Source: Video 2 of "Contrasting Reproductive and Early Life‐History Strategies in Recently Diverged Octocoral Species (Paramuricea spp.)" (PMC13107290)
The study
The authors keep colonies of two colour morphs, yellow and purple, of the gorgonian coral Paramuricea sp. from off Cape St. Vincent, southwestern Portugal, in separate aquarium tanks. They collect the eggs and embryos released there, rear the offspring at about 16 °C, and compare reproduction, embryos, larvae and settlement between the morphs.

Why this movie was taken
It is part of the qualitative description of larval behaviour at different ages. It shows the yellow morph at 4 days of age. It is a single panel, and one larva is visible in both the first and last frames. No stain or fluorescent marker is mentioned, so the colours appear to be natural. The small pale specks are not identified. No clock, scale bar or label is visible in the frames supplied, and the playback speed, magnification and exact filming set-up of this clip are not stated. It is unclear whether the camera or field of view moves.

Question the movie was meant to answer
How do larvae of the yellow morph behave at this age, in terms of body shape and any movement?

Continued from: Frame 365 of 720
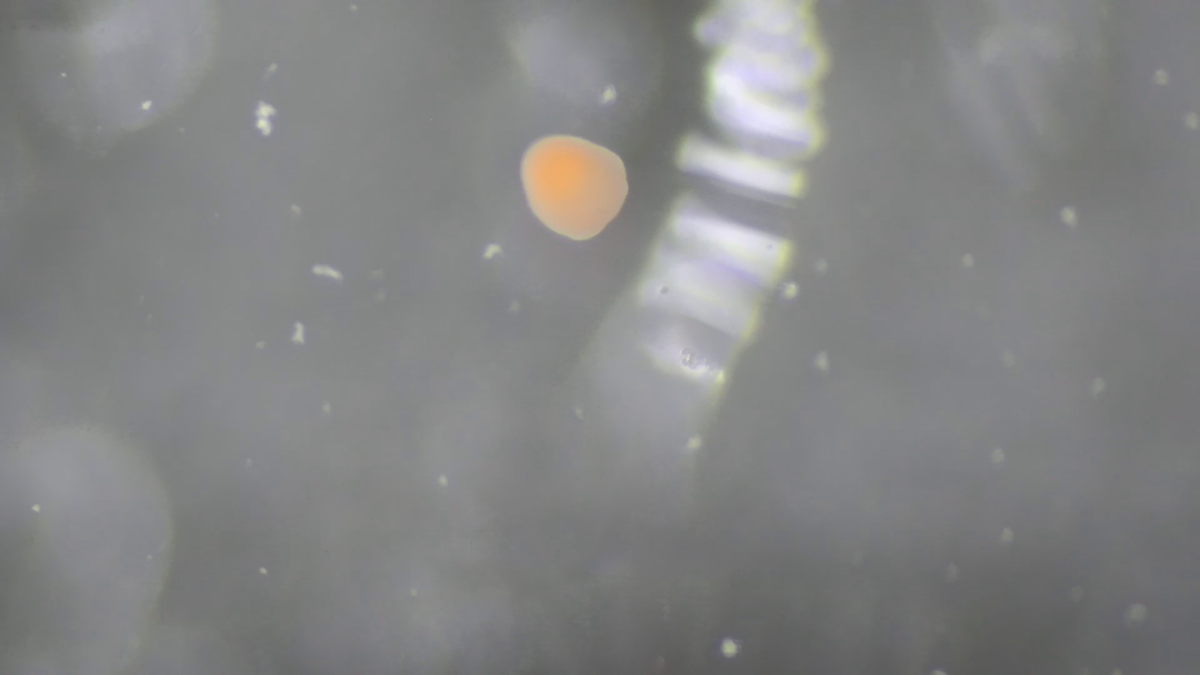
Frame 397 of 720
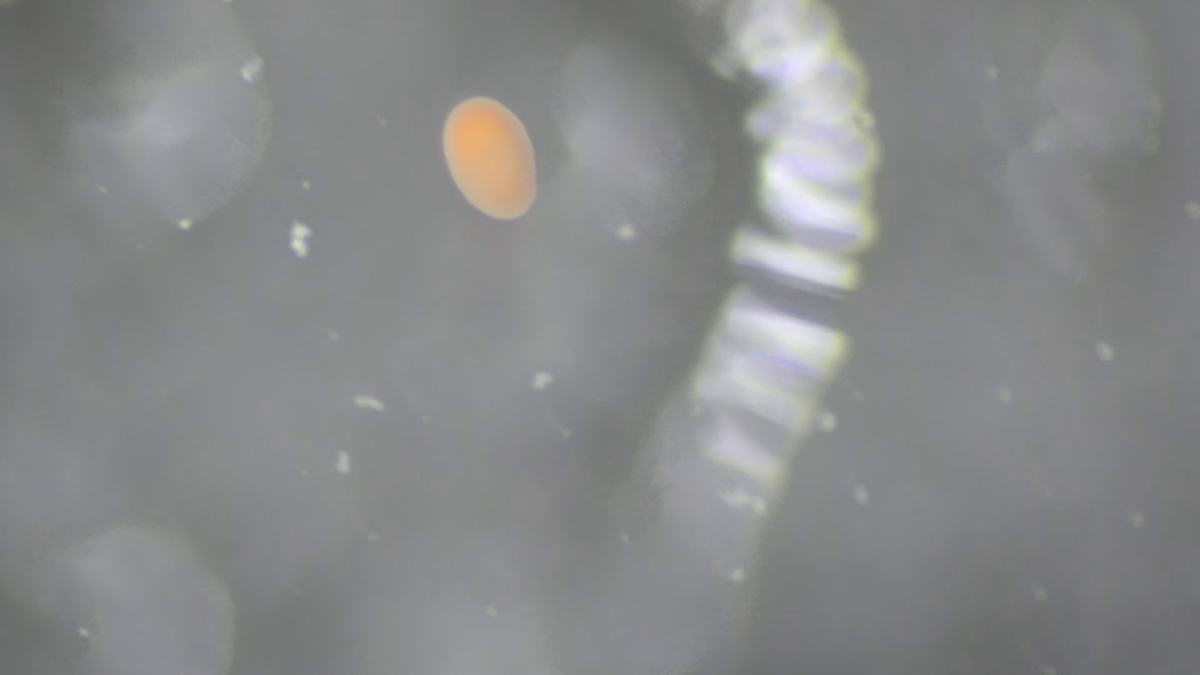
The larva leaves its squat phase and swims on, pigmented end first, gaining about 1.6 body lengths on the free specks. Its net path is still oblique, while the long axis swings back toward the earlier forward heading, the return part of a helical arc. Averaged over the latest full turn of the body, however, the course points roughly 20° to one side of where it pointed during the first three turns. The larva thus seems to be changing course slowly while it spirals; whether it steers or simply drifts off line is not visible.

The cornered, rounded-triangle profile smooths first into a tapered egg, then into a slender ellipsoid about 1.5 times as long as wide. The body lengthens and narrows by about a seventh each, so swinging back into the plane is not enough by itself. Rotation to show the narrower side, presumably under ciliary drive, adds the narrowing, and the larva went from squat to slender in the same order two turns earlier. The squat form was therefore a view of the body, not a lasting change of it.

A speck passed closely on one flank ends slightly nearer the larva's track but is left behind, consistent with local flow and without evidence of capture.

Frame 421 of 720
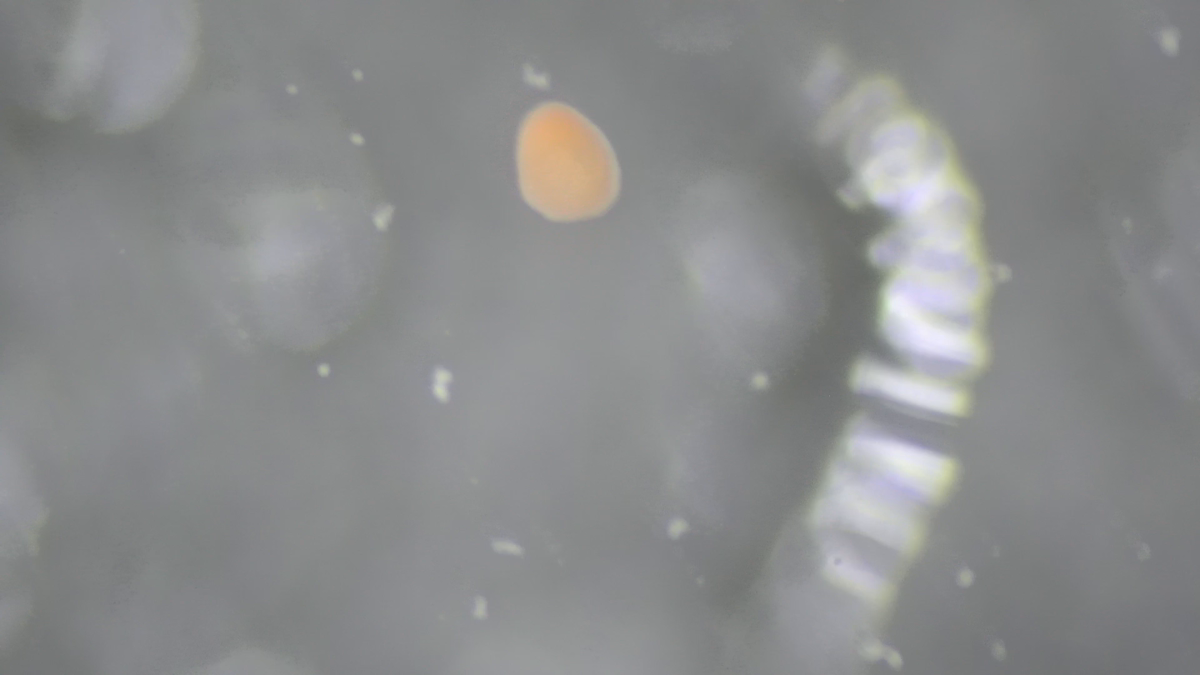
The larva keeps advancing pigmented end first, gaining about one body length on the free specks, and its body turns a broader face to the viewer. Its gain comes in short, uneven steps, including a slight sideways slip, but the whole field moves jerkily here and the pace averaged over longer stretches stays normal, so the larva need not have stalled. The later path and the body axis lie closer to the earlier forward heading, the return swing of its helical course.

The larva ends about a tenth wider and slightly shorter, with a blunt, cornered rear and one bulging flank. It showed this broad outline about 94, 188 and 376 frames earlier, at the same point of the turn, although the view was partly cut off one turn ago. Rotation that exposes the broader face of a lopsided, somewhat flattened body, presumably under ciliary drive, therefore fits best. Broadening while swimming at normal pace also shows that a squat profile does not itself mean slowing.

A speck now close ahead still drifts with the others, so no contact or flow effect is evident.

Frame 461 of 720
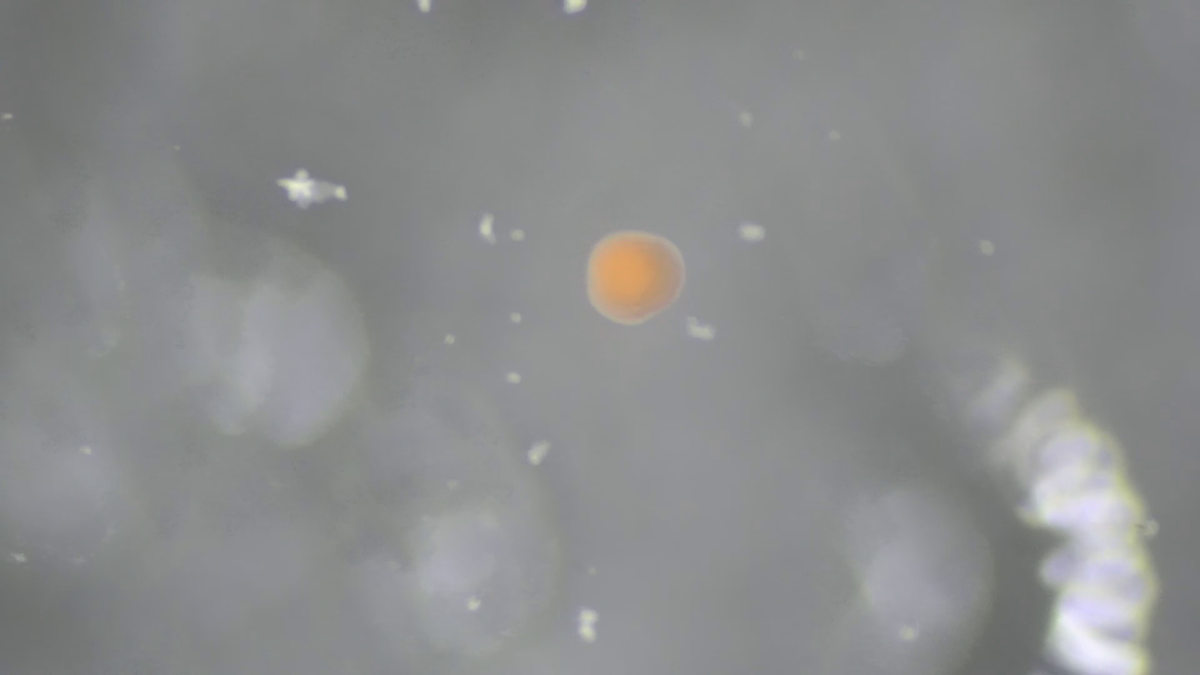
The larva swims on, pigmented end first, then tips almost end-on to the viewer, as it has done before at this point of its spin. It gains about 1.3 body lengths on the free specks in uneven steps, and its in-plane progress slows clearly at the end. Its long axis turns through roughly 60-70°, always in the same direction. The larva made swings of similar or greater size just before the end-on postures near frames 87 and 270, so this is another pass of the repeating wobble rather than an exceptional turn.

The body first shows a slender ellipsoid, then becomes nearly circular, about as wide as its earlier short axis, with pigment near the middle inside a paler rim. Shortening without much widening fits tilt out of the plane better than body-wall contraction. The late slowing fits it too, because a larva pointing along the line of sight shows little sideways travel. Cilia presumably drive the pivot, but they are not resolved.

The speck ahead meets the front, stays visible across the body and emerges behind, having drifted almost like the others. It probably lay between larva and lens, and was neither captured nor carried along.

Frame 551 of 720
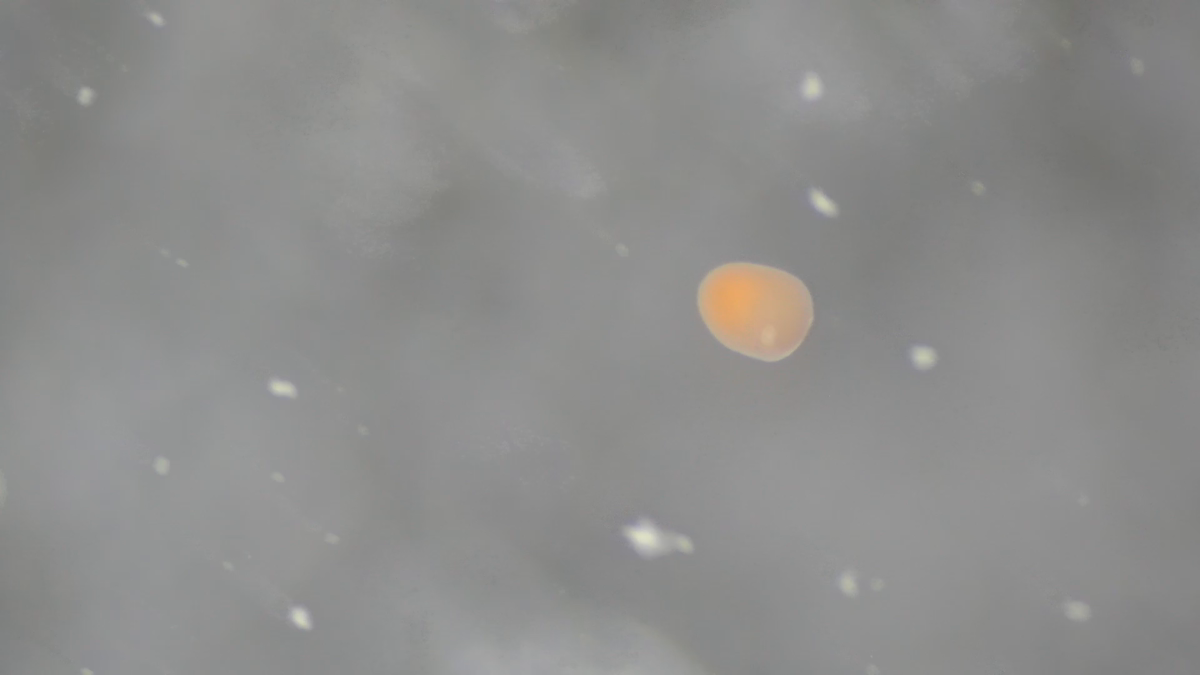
The larva comes out of its end-on posture and returns to sustained swimming, pigmented end first, gaining about three body lengths on the free specks over almost one full turn. It gains less while the round profile opens into an ovoid with a narrow pale rear and then a slender ellipsoid. After that its pace is nearly even until it begins to tip again at the end. This recovery supports tilt, rather than contraction, as the cause of the near-circular outline.

During the fast run the path bends by roughly 20° and the long axis swings further the same way, as it has before each earlier end-on tip. Beneath this wobble the course keeps shifting: averaged over the turn, it now points nearly 40° to one side of the starting heading, compared with about 10° or less in the first three turns. The larva is therefore turning gradually, though nothing here shows a cue or active steering. The pale rear goes from smooth to broad, tapered, then blunt and cornered without slowing progress, in the order seen on earlier turns, which again fits rotation of a lopsided body.

The pale spot now over the rear is probably a speck met at the front, not a mouth: its spacing from a neighbouring free speck hardly changes, so the larva neither captures nor tows it.

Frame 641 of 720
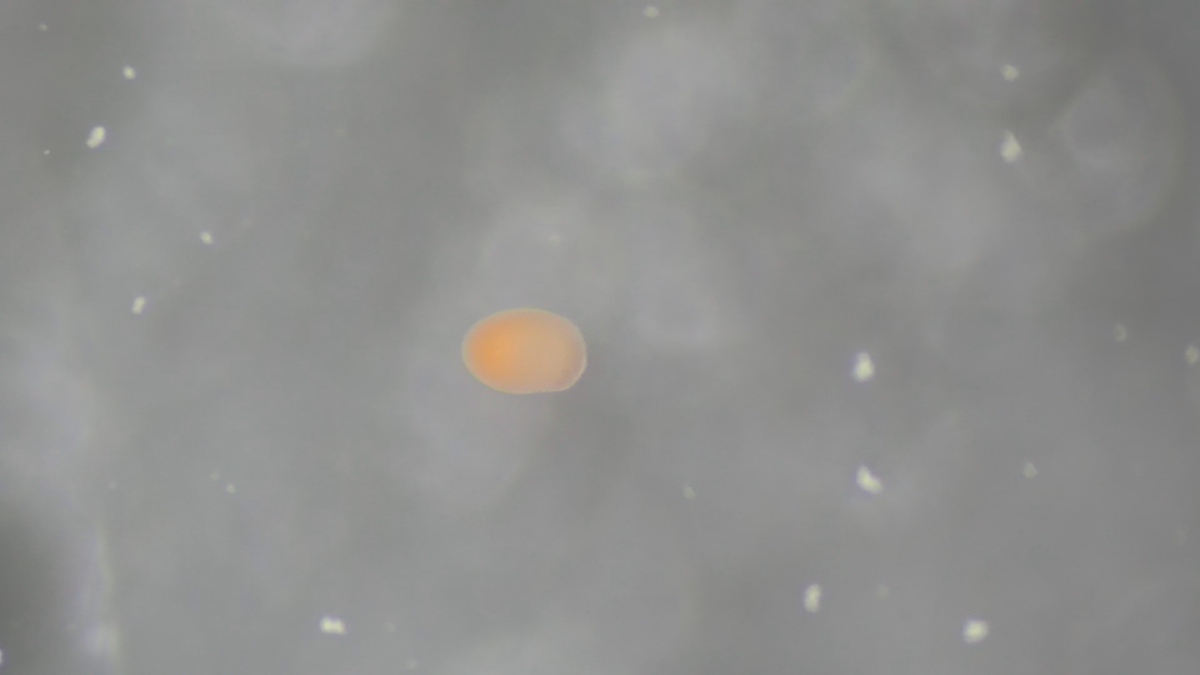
The larva slows, reorients and then swims off with increasing speed, pigmented end first, gaining about three body lengths on the free specks over nearly one turn of its body. Its long axis first swings about 35° toward its original forward heading, then back through roughly 60° to the other side, while its path follows less sharply. This out-and-back swing is the usual wobble of its helical course. The net course nevertheless shifts by about another 20° to the same side as before, so a gradual turn continues beneath the helix.

In the slow phase the body looks rounder, with central pigment and a narrow pale rear. It then opens through a bulging ovoid into a slender ellipsoid with a small notch near the rear. The same sequence has followed each end-on tip, as expected if a lopsided body tilts and rotates under presumed ciliary drive. Each slowing comes with that tilt, so part of it is probably travel toward or away from the viewer rather than weaker swimming.

The pale spot over the rear separates and drifts with the specks, confirming it is not a mouth. A fainter speck, probably the one met ahead, disappears behind the body and emerges shifted forward by about a third of a body length before being left behind. Near-body flow or brief contact would explain this, without capture.

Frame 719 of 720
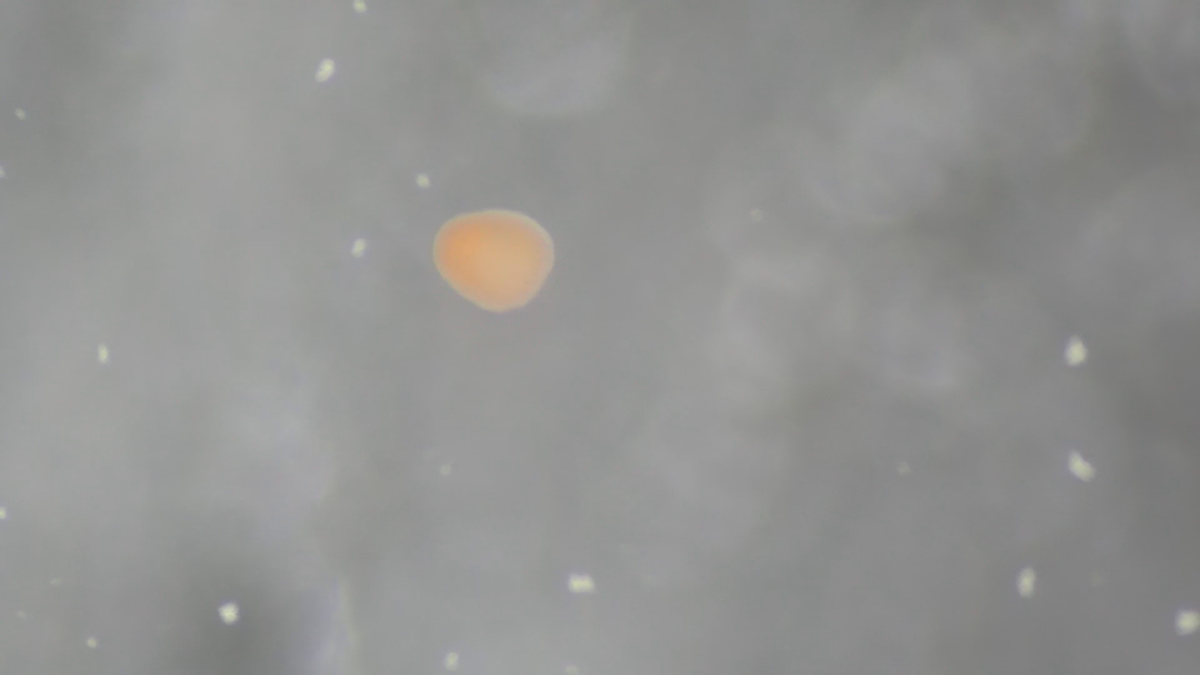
The larva ends the clip still swimming, pigmented end first, gaining about two body lengths on the free specks. It turns squat while still advancing, slows to roughly half that pace as its long axis swings back by about 20°, then picks up without stalling. Its net course lies about 75° to one side of the starting heading, so the gradual turn that began near mid-clip has continued to the end.

The slender ellipsoid becomes rounded with central pigment, then an oblique egg, and finally a rounded triangle that bulges on the flank where the notch lay. The larva has passed through this cycle about every 94 frames, more than seven times in all. So regular a return to the same outlines, locked to the swing of the axis, is what a nearly rigid, lopsided body shows when it spins and tips, presumably driven by cilia. Repeated contractions would have to keep exact time with the spin. A speck close ahead keeps its spacing from a neighbour, so the larva has not visibly disturbed it.

Across the movie, this four-day larva travels persistently while staying compact. It shows no lasting elongation, substrate probing or attachment, but one clip cannot establish whether it is competent to settle.

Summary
This four-day-old larva is already a polarised, free-swimming planula that spins and follows a roughly helical path. In other octocorals, beating epithelial cilia drive such movement, and stored maternal yolk supplies the energy, as in the non-feeding larvae of *Paramuricea clavata* [PMC7581755]. Cilia are unresolved here, but from frame 1 to 719 the larva gains roughly 25 body lengths on the drifting specks, with its pigmented end leading throughout.

Its outline, the flank on which it bulges and the swing of its long axis all repeat about every 94 frames, so it makes more than seven turns in the clip and advances about three to four body lengths per turn. It shows two broad faces per turn, which suggests a flattened as well as lopsided body. On most turns it tips nearly end-on (around frames 87, 270, 461, 559 and 656; more weakly near 175 and 367). The sustained slow phases come with the near end-on tips, so they are at least partly travel along the line of sight. The brief halts and bursts around 349–441 are no safe sign of stalling, because the whole field jumps there. Beneath the helix the course bends gradually: it stays near its starting heading for the first three turns, then veers to one side by about 75° by the end. The larva never visibly attaches or probes a surface.

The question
At this age the larva is compact, ovoid and lopsided, at most about 1.5 times as long as wide, and swims actively, pigmented end first. Frames 1 and 91 show the starting shape and self-propelled travel; 45, 233, 421 and 517 show the same broad outline returning at the same point of the spin; 85, 273 and 461 show the tip toward end-on; 719 shows it still compact and moving. Directed swimming and rotation are clear, and a helical course is well supported, though inferred from one view. Most apparent shape change is explained by rotation and tilt. The caption of the 12-day clip says that older larvae no longer change shape as frequently, and mature larvae of another octocoral can switch between round and elongated [PMC8340903], so small contractions cannot be excluded, but none is needed here. By comparison, the 12-day larva filmed from this morph is about twice as long as wide in outline, bent, and also swims pigmented end first. Absolute speed cannot be measured, and one larva cannot represent the morph or show competence to settle.

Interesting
1. Pigment stays concentrated toward the leading end whenever the body lies in plane, and the 12-day larva also leads with its pigmented end. The front of a swimming cnidarian planula is its aboral pole [PMC12225738], so yolk or carotenoids may be stored mainly toward that pole. The association is clear in these two larvae; its composition and cause are guesses. Lipid staining, sections and aboral gene markers would test it.

2. The wobble of the path keeps the same period as the spin of the lopsided body. Body asymmetry, or an uneven ciliary drive fixed to the body, may therefore set the helix. The shared period is secure; the cause is not. Two-camera tracking, and comparing larvae of different symmetry, would test it.

3. The slow turn after about frame 285 is separate from the helix. In other swimmers, changing a helix slightly on each turn is a way to steer, but a drift of the swimming axis or flow could also produce this. Filming with a controlled light or chemical cue would distinguish them.

4. Some specks shift as the larva passes (by 91, 159 and 641), but none is retained. Ciliary flow or brief contact could displace them without feeding. Non-capture is fairly secure here; the mechanism is not. Particle tracking with high-speed ciliary imaging would test it.

